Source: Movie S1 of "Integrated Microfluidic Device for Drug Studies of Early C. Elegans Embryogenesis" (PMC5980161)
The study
The authors build a transparent PDMS-on-glass microfluidic chip intended for obtaining early C. elegans embryos from gravid adults, holding them for imaging and exposing them to drugs.

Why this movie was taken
It documents the handling procedure with gravid N2 wild-type adults; no drug is used. The images are transmitted light, without fluorescent markers. One panel changes view and magnification. The extraction chamber (2 mm × 2 mm, 60 µm high) contains an array of compressible pillars, seen as small circles, and is bordered by filter structures. Manual pressure can be applied to its roof. The adjacent array has a serpentine channel with microtraps, each designed for one embryo. Here flow for transfer was applied by hand with a 1 ml syringe. Captions at the bottom name the steps; the printed clock (minutes:seconds) runs from 00:00 to 02:22. Many frames are repeats. No scale bar is visible in the first and last frames.

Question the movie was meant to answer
What happens to the worms and their embryos during handling on the chip, where do embryos end up, and how long does it take?

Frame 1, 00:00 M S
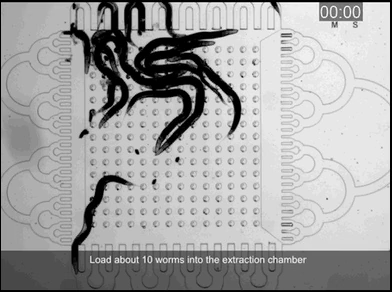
Gravid C. elegans hermaphrodites are the source of embryos here. In these animals, oocytes pass through the spermatheca, are fertilized by stored sperm, and acquire a chitin-containing eggshell and permeability barrier as they move into the uterus. Eggs are normally laid through the vulva at roughly the gastrula stage, a couple of hours after fertilization, so the earliest divisions happen inside the mother and those embryos must be released artificially. The worm is a pressurized tube of cuticle and muscle. The experiment will test whether squeezing it between roof and pillars can force the uterine contents out while the stiff eggshells protect the embryos, and whether flow can then carry them to the traps.

The worms are now loaded and still have intact outlines, mostly clustered at one side, with some bodies bent through the filter openings there. Their trunks look dark because gut granules, yolk and the packed gonad and uterus scatter light, while the tapered head and tail ends transmit more. Individual uterine embryos cannot be resolved. A few isolated dark ovals among the pillars, about 50 µm long judged from the chamber width, are probably eggs already laid or shed during loading. A single frame cannot show whether the worms are moving.

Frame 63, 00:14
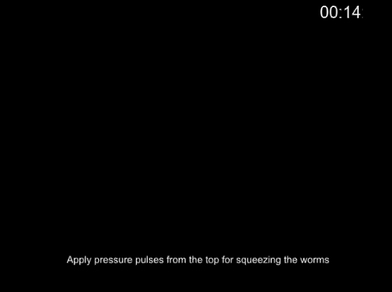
The worms are alive and still under muscular control, though crowding and pillars hold most of their trunks nearly in place. Over the first nine seconds, the lone worm curls and re-extends its lower end. In the cluster, two body ends that lay together separate as one bends away. Such local bends fit body-wall muscle contraction, with a possible contribution from flow.

The loose, egg-sized ovals behave differently: one drifts several pillar spacings and settles, another shifts slightly and a third stays put. This is probably residual flow carrying passive objects until pillars or friction stop them, and no new ovals appear.

By 00:12 the trunks look paler and more textured, but the whole field has brightened, so this is not evidence of emptying. The body outlines remain intact as an opaque object enters. At 00:14 light is blocked, probably by whatever presses the roof, so neither compression nor embryo release can be seen yet.

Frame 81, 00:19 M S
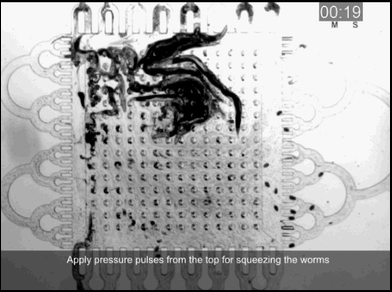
The worms' body walls are failing under the pressure, and their contents, including embryos, are spilling out. When light returns at 00:15 after the first press, many animals look flattened or broken, and roughly two dozen compact, egg-sized ovals are loose in the lower half of the chamber, where only about three lay before. A granular plume streams with them from the main cluster through the opposite filter; it is probably a mix of yolk, gut granules and torn gonad or intestinal tissue. By 00:17 most of these ovals have left the pillars and only a few sit at or near the openings, so outflow clears free embryos within about two seconds.

A second press follows, and by 00:19 several bodies nearest the filter beside the cluster are pale, ragged husks, so this loss of density reflects emptying rather than brightness alone. Other trunks remain dark, so release is uneven. More than a dozen ovals now lie around the opposite filter, some beyond its openings, while haze covers the lower pillars, as expected if the moving roof pumps fluid.

The soft tissue disperses while the ovals keep their outlines at this magnification, consistent with protection by stiff eggshells. Exit through the vulva versus a tear cannot be distinguished, nor can embryo viability be judged.

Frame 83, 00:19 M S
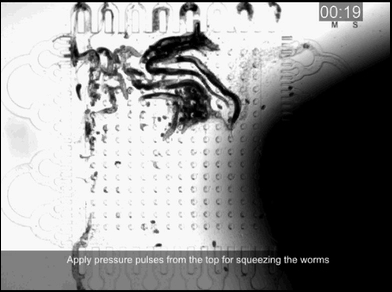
Within the same clock second, more embryos become visible as separate bodies. A few compact ovals now lie just below the tangled worms, and others sit between the cluster and the upper part of the opposite filter, where few were distinct before. Some may have been freed by the last press, while others were probably hidden under tissue and uncovered as the bodies shifted. The darkest clump still looks lumpy at roughly egg size, so it may hold embryos caught in torn tissue.

Several long trunks still keep continuous outlines, with clearer gaps between them. Their cuticle probably holds even where contents have leaked, and emptying remains incomplete.

A granular haze now lies among the upper pillars and runs into the top channels of the opposite filter, suggesting that roof-driven flow redirects fine debris. Its apparent loss lower down is partly brightening. The dark object has returned, probably for another pulse, and hides most embryos lower on that filter, so their disappearance does not show transport.

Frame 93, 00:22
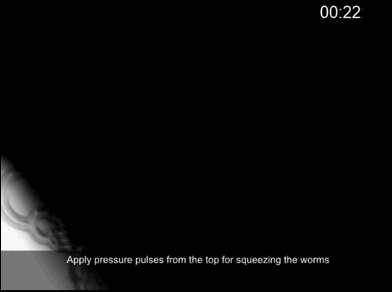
The worms are being crushed further by repeated roof pulses, and more of their tissue is collapsing toward the filter nearest them. In a brief view at 00:21, between two presses, the bodies there are rearranged and look ragged. A pale, flattened strip, probably an emptied cuticle with some tissue attached, now lies along that filter where there was none at 00:19. Fine granules also appear in the curved channels beyond it. Pressure is probably driving fluid outward through the narrow openings, which pass yolk and gut debris but hold back worm carcasses. Some of those granules may have been washed out by the brighter light earlier.

A few compact, egg-sized ovals still sit among the lower pillars with their outlines kept, consistent with eggshells surviving pulses that shred soft tissue. Shadow covers the long trunks, the dark clump and the opposite filter, so further embryo release cannot be counted. At 00:22 another press blocks nearly everything.

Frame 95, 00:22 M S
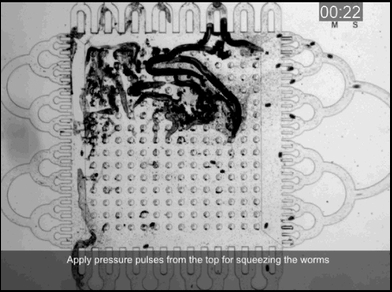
The roof presses are separating the worms by what they can withstand: soft tissue shears apart, cuticles collapse but stay in long pieces, and embryos come away as compact ovals. With the light back, the animals nearest the filter beside the cluster are ragged fragments, while several long, dark trunks, including one bent through the upper openings, still hold their contents. The pale strip along that filter now proves continuous with a dense, dark stretch at the chamber corner, so it is probably one partly emptied worm rather than the wholly emptied cuticle suggested earlier. Its contents may have been lost from, or squeezed out of, only one part of the body.

About ten ovals lie at or near the opposite filter, and three more are strung along the merging channels beyond it. Fluid pumped by the roof probably carried these through openings that exclude worms. Their smooth outlines suggest intact eggshells, though not viability.

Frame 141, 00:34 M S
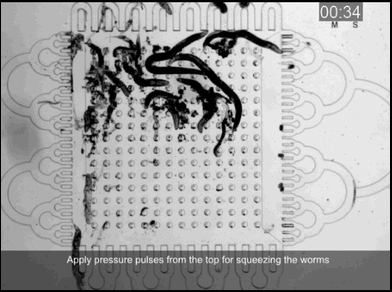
The system is shifting from tissue rupture to clearance. Flow is carrying loose embryos and yolk-like haze out, while the filters and pillars hold back the carcasses. The haze is largely gone by 00:26, when ovals are travelling in the channels beyond the opposite and lower filters. By 00:34 those channel ovals have left view, and only about five remain at the opposite filter, two of them touching. Their arrival in traps is not shown.

Some adults probably survive: the worm bent through the upper openings pulls free and straightens toward the corner, and a long neighbour's tapered end bends and re-extends, as muscle contraction would do, although flow may help. A thin, dark strand emerges from the torn tangle and swings, probably extruded gut or gonad.

Two slender bodies, each about 250 µm long and fitting L1 larvae, slip through the filters. The first crosses the opposite filter at 00:27, reaches a channel junction by 00:29 and flexes there. The second leaves the carcasses at 00:32 to 00:33 through the filter beside them and bends in its outlet. The filters evidently do not select embryos alone.

The pale strip and dark corner piece now look separate, so the single-worm reading is uncertain; they may have torn apart.

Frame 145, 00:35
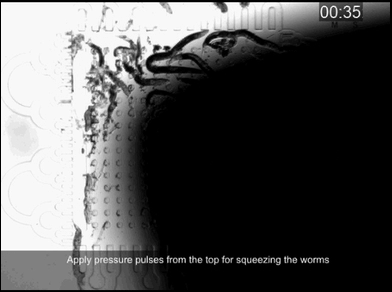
The worms and embryos are at the start of another compression cycle, but no further rupture or embryo release is visible yet. Just before the shadow arrives, the long trunks, the torn tangle and the hanging strand hold nearly the same positions as at 00:34. The ovals at the opposite filter also stay put, so flow there is probably weak between presses, or the openings are holding them.

The exception is the slender, probable L1 larva in the outlet channel beside the carcasses. It bends, and then only a short piece is visible at the filter. It may have swum or been drawn back toward the chamber, but strong brightening there could hide the rest of its thin body. By 00:35 the shadow covers the opposite filter and most pillars, so neither the embryos' disappearance nor that of the other probable larva, still at its channel junction at 00:34, shows transport.

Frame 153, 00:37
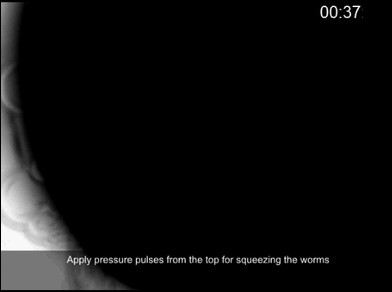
The probable L1 larva has apparently gone back through the filter into the extraction chamber. At 00:35 a short piece of it lay at the openings beside the carcasses; by 00:36 that piece is gone and a slender, hooked body lies just inside the filter, slightly farther along. This supports re-entry over simple concealment by bright light, although the two views may not show the same animal. Active swimming or flow drawn inward by the roof could have moved it, and its curled posture fits either.

The torn tissue stays lodged among the pillars, and a compact, egg-sized oval beside it does not move, so flow there was probably weak before the next press. Dark marks around the lower pillars stand out as the shadow shifts, which is not evidence of fresh release.

By 00:37 the press hides every animal and the remaining channel walls look blurred and displaced, consistent with PDMS deforming under load. Its effect on the worms and embryos cannot yet be seen.

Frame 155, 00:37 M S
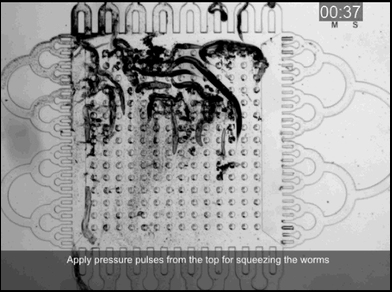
The latest press has apparently ruptured more tissue, so the adults are leaking again. A fresh granular plume runs from the central tangle down through several rows of pillars, where the haze had largely cleared earlier; it is probably yolk, gut granules and gonad fragments driven out as the roof moved. Fine granules also speckle the upper channels beyond the filter beside the carcasses.

Several bodies now have pale, tapered stretches, as expected where contents have been lost, while two long trunks still look dark and continuous. The pale strip near the lower corner has parallel edges and a blunt end, fitting a largely emptied cuticle, and a gap separates it from the dark piece in the outlet, favouring two separate pieces.

Many egg-sized bodies crowd beneath the arched worm and around the tangle, so embryos may be free but held up there, though pillars and tissue clumps blur any count. Few clear ovals remain at the opposite filter. The probable L1 cannot be followed.

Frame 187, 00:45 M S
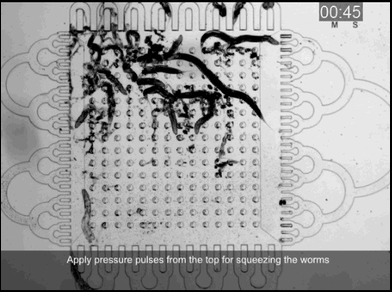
Flow is now clearing what the last press released, and it sorts the material by mobility. The granular plume drifts across the lower pillars toward the opposite filter and has largely dispersed by 00:41. Compact, egg-sized ovals follow: about a dozen come off the tangle at 00:41 to 00:43 and pass between the pillars. By 00:44 a few are at or beyond that filter, and by 00:45 a touching pair remains at its openings. This supports the idea that freed embryos were held up in the tissue; many still appear trapped there.

The long trunk hooks inward, then extends toward the opposite filter, and the arched worm's free end swings the same way. Drag along the flow could explain the extension; the hook hints at remaining muscle activity.

Several tapered stretches that looked pale at 00:37 are dark again, so I overstated their emptying; they were probably partly flattened and rounded up as the roof recovered. The pale strip stays pale, as expected for a largely emptied cuticle.

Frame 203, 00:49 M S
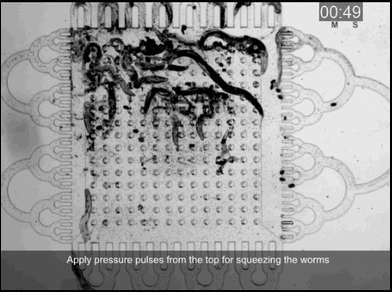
The worms have leaked again under another press, and the pulse is now delivering embryos to the outlet. When light returns at 00:49, egg-sized ovals and fine granules are crossing the filter opposite the tangle, where only a touching pair sat before. Within that second, one oval in a lower merging channel disappears from view, probably carried onward, and another lies in an upper channel. Several more rest at the openings. Granules also speckle channels on the other side, as expected if the roof drives fluid outward in several directions.

The arched worm's far end has folded down and paled. A new pale strip, about half a millimetre long, lies along the neighbouring filter with ovals near its lower end: perhaps extruded gonad or gut, or a displaced carcass. Other trunks are paler too, but similar paling partly reversed after the last press, so flattening may contribute. The long trunk stays dark and continuous, so emptying remains uneven. The ovals keep smooth outlines, which fits intact eggshells but says nothing about viability.

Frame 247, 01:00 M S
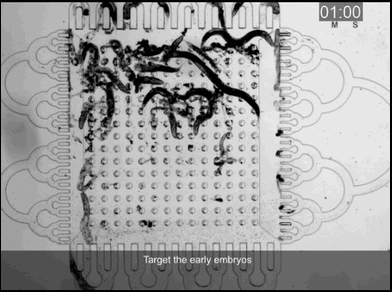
The press has freed another large batch of embryos, comparable to the one that followed the first press, and flow clears most of them within about four seconds. At 00:51 a few ovals leave the tangle. By 00:53 some two dozen, still compact, are spread through the lower pillars, with a granular plume ahead of them near the lower corner of the opposite filter. By 00:55 only a handful are left in the pillars and one is already in a lower outlet channel; the rest probably left through the lower and opposite filters. That so many come out after several presses means the torn tissue had been holding embryos back. From 00:57 little moves, and small clumps of ovals sit at the opposite openings, perhaps jammed together or left there as flow weakened.

The arched worm's folded, pale end lifts, darkens and extends to the filter, so its paling was mostly flattening, not emptying. Roof recoil and flow could explain this without muscle activity. The strip along that filter stays pale, favouring extruded tissue or an emptied body, and another torn, pale piece has lodged above the older husk.

The caption now turns to early embryos, but their cell stages cannot be resolved at this magnification.

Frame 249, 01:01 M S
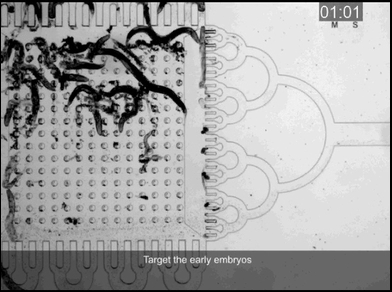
The worms and freed embryos are in a pause between pulses: nothing visibly leaks, bends or travels in this second. The whole scene has shifted because the view moved toward the outlet. Relative to the pillars, the long dark trunk, the arched worm, the tangle and the torn pieces keep their positions, so there is no sign of muscle activity or strong flow.

The small clumps of ovals also remain at the opposite filter's openings. Their staying put after the press supports jamming or settling there in weak flow, though embryos sticking to one another or to torn tissue could also hold them.

The newly visible channels beyond that filter join into one outlet, which contains scattered specks but no clear egg-sized bodies. Embryos that passed through earlier have therefore probably moved farther downstream, but this view does not show them arriving in traps. Nor can their age be judged: cleavage stages remain unresolved despite the caption.

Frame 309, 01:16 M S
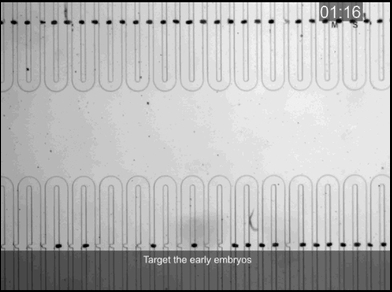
The freed embryos have reached the array and are held mostly one per microtrap, while the adult carcasses remain behind in the chamber. Loading itself is not shown: the first traps are already occupied when they come into view at 01:03.

About 47 of the 50 first-row traps hold an egg-sized body. The second row holds one in 22 of the first 25 traps after its connection to the first, but in only about four of the next 17. This pattern suggests sequential filling: an empty trap draws flow through it until an embryo plugs it and diverts later embryos onward, and the supply then ran short.

A thin, flexible body about 250 µm long is swept through meanwhile, from the middle of the first row at 01:12 into the second row at 01:14 and to its patchy part by 01:16. It could be an L1 larva or debris, and these views may not all show one object. Passing some 50 traps in four seconds needs strong flow, not swimming, yet the seated embryos keep their places. Clumps still at the chamber filter show that transfer was incomplete. Cleavage stage and viability are unresolved here.

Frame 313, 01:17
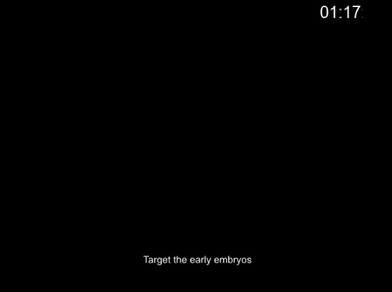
A thin, flexible body is being carried through the second row while the embryos stay seated in their traps. Within the same clock second, the curved body leaves its channel and a small, open loop appears several traps farther along, toward the emptier end of the row, level with empty traps. They are probably the same object, and its unrolled length, a few embryo lengths, fits an L1 larva. That weakens the debris alternative, although a flexible strand could also bend this way.

A shift of several hundred micrometres is too fast for larval swimming alone, so flow probably carried it past occupied traps or through empty ones. Its direction fits the inferred filling order. The captured embryos do not shift and the empty traps stay empty, so plugged traps hold against this flow and no new embryos arrive.

At 01:17 the picture is blank during a cut to the next step, so it says nothing about the embryos, whose stages remain unresolved.

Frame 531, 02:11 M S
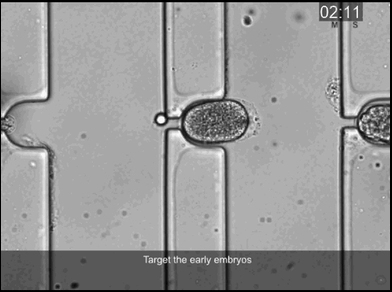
The trapped embryos are now seen closely enough to stage, and the catch is mixed in age and condition. From 01:28 to 02:08 the view runs along the first row and back along the second. At least five shells hold two clear cells; many others hold more, so embryos of different ages were released together. At least six first-row bodies are pale, shrunken inside the shell, vacuolated or partly pushed through the throat, so not every embryo came through intact.

Retention was imperfect too. About ten first-row traps that held egg-sized bodies at 01:04 to 01:10 are empty, and in each row one embryo lies crosswise outside its seat. Manual flow probably surged through or backward around the blank interval; the loss itself is not shown.

The embryo magnified at 02:11 is in the second row, recognizable by a droplet or bubble at its throat and an empty trap beside it. It is about 50 µm long and evenly granular, with no furrow or cell boundary, so it is probably still one cell. Neither pronuclei nor a spindle are clear. Its smooth oval fits an intact shell, but viability cannot be judged. Residue clings to its outer end, and the neighbour looks coarser, probably many-celled.

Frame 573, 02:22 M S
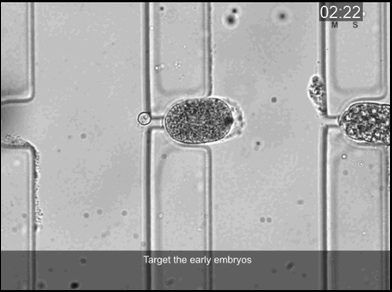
The captured embryo shows no visible development in these 11 seconds, which is expected: its first division should take minutes to tens of minutes. It stays seated against the throat while the view drifts, so the trap holds it steadily. Most apparent changes follow a change of focus. The interior remains granular without a furrow or cell boundary, supporting the one-cell reading. A faint paler patch near the middle by about 02:17 might be yolk excluded by a nucleus or spindle, but it is too weak to stage the embryo.

A dark clump resolves at the embryo's outer end, probably tissue debris on or beside the shell; a pole-associated structure inside remains possible. The cap there looks like a thin film with granules, fitting torn maternal tissue. The neighbour now shows many rounded units, strengthening the view that it is older. The round body at the throat contains fine structure, so it is probably a shed cell or cytoplasmic droplet rather than the bubble I allowed earlier. Viability remains untested here.

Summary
Gravid worms are pressurized tubes of soft tissue holding embryos in stiff eggshells, so squeezing separates the two. At 00:00–00:09 the animals had intact outlines and bent locally. When light returned at 00:15 after the first press, many looked flattened or broken, and about two dozen ovals and a granular plume were already free. Repeated presses gave further leakage by 00:37 and 00:49, then another batch of about two dozen ovals at 00:53. Emptying was uneven: some trunks stayed dark, and some pale ones darkened again, showing that flattening can mimic emptying. Fluid carried haze, ovals and larva-like bodies through the filters, while most carcasses and some embryos stayed behind. From 01:03 to 01:16, about 47 of 50 first-row traps were occupied and the second row thinned out after its first 25, as expected from sequential filling. The closer survey at 01:28–02:08 showed two-cell and many-celled embryos, some damaged ones, and about ten first-row traps that had lost their occupants. At 02:11–02:22 one second-row embryo was evenly granular without a furrow, probably one-cell.

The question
The movie answers most of this. The frames at 00:15–00:19, 00:37 and 00:49–00:55 show worms rupturing and embryos leaving them; those at 01:03–01:16 show embryos held in traps, and 01:01 shows carcasses and clumped embryos left behind. Passage from filter to trap is not shown. By the printed clock, the first press frees embryos within about 15 seconds, occupied traps appear at 01:03, and a target embryo is in close view by 02:10. Hidden edits cannot be excluded, so this may not be true procedure time. The survey supports a mix of early and later stages, but no division is seen, so viability and later development remain unknown here. In the authors' other assays, 31 of 31 and 35 of 37 trapped one- to eight-cell embryos hatched.

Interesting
1. A probable one-cell embryo sits in the same array as two-cell and many-celled ones. N2 adults hold up to about 15 eggs, usually laid near the 30-cell stage (PMC10987095), so crushing may release the whole uterine age range, with traps not selecting by stage. I am confident the ages differ, less so of exact stages. Staging every trapped embryo with a histone and membrane reporter would test this.

2. Ovals look intact in the chamber, yet at least six first-row bodies are pale, shrunken, vacuolated or squeezed into a throat, and about ten traps empty between surveys. The chitin layer gives the embryo its rigid oval form while a separate lipid-rich layer forms the permeability barrier (PMC5603424), so a smooth outline does not prove an intact barrier. Roof presses, manual flow or prior defects could each explain the damage. In the authors' long recording, most embryos stay seated for hours, so surges here are a likely cause of loss. Comparing syringe-pump with manual flow, and scoring dye exclusion and hatching, would separate these.

3. Two slender, flexing bodies about 250 µm long enter opposite outlets at 00:27–00:34, and a similar body is swept through both trap rows at 01:12–01:16. These may be L1 larvae, from internal hatching, which prolonged stress can cause (PMC10987095), or carried over during loading. I am fairly sure of the first two, less sure of the third. Washed, age-matched adults and higher-magnification imaging before pressing would distinguish these sources.

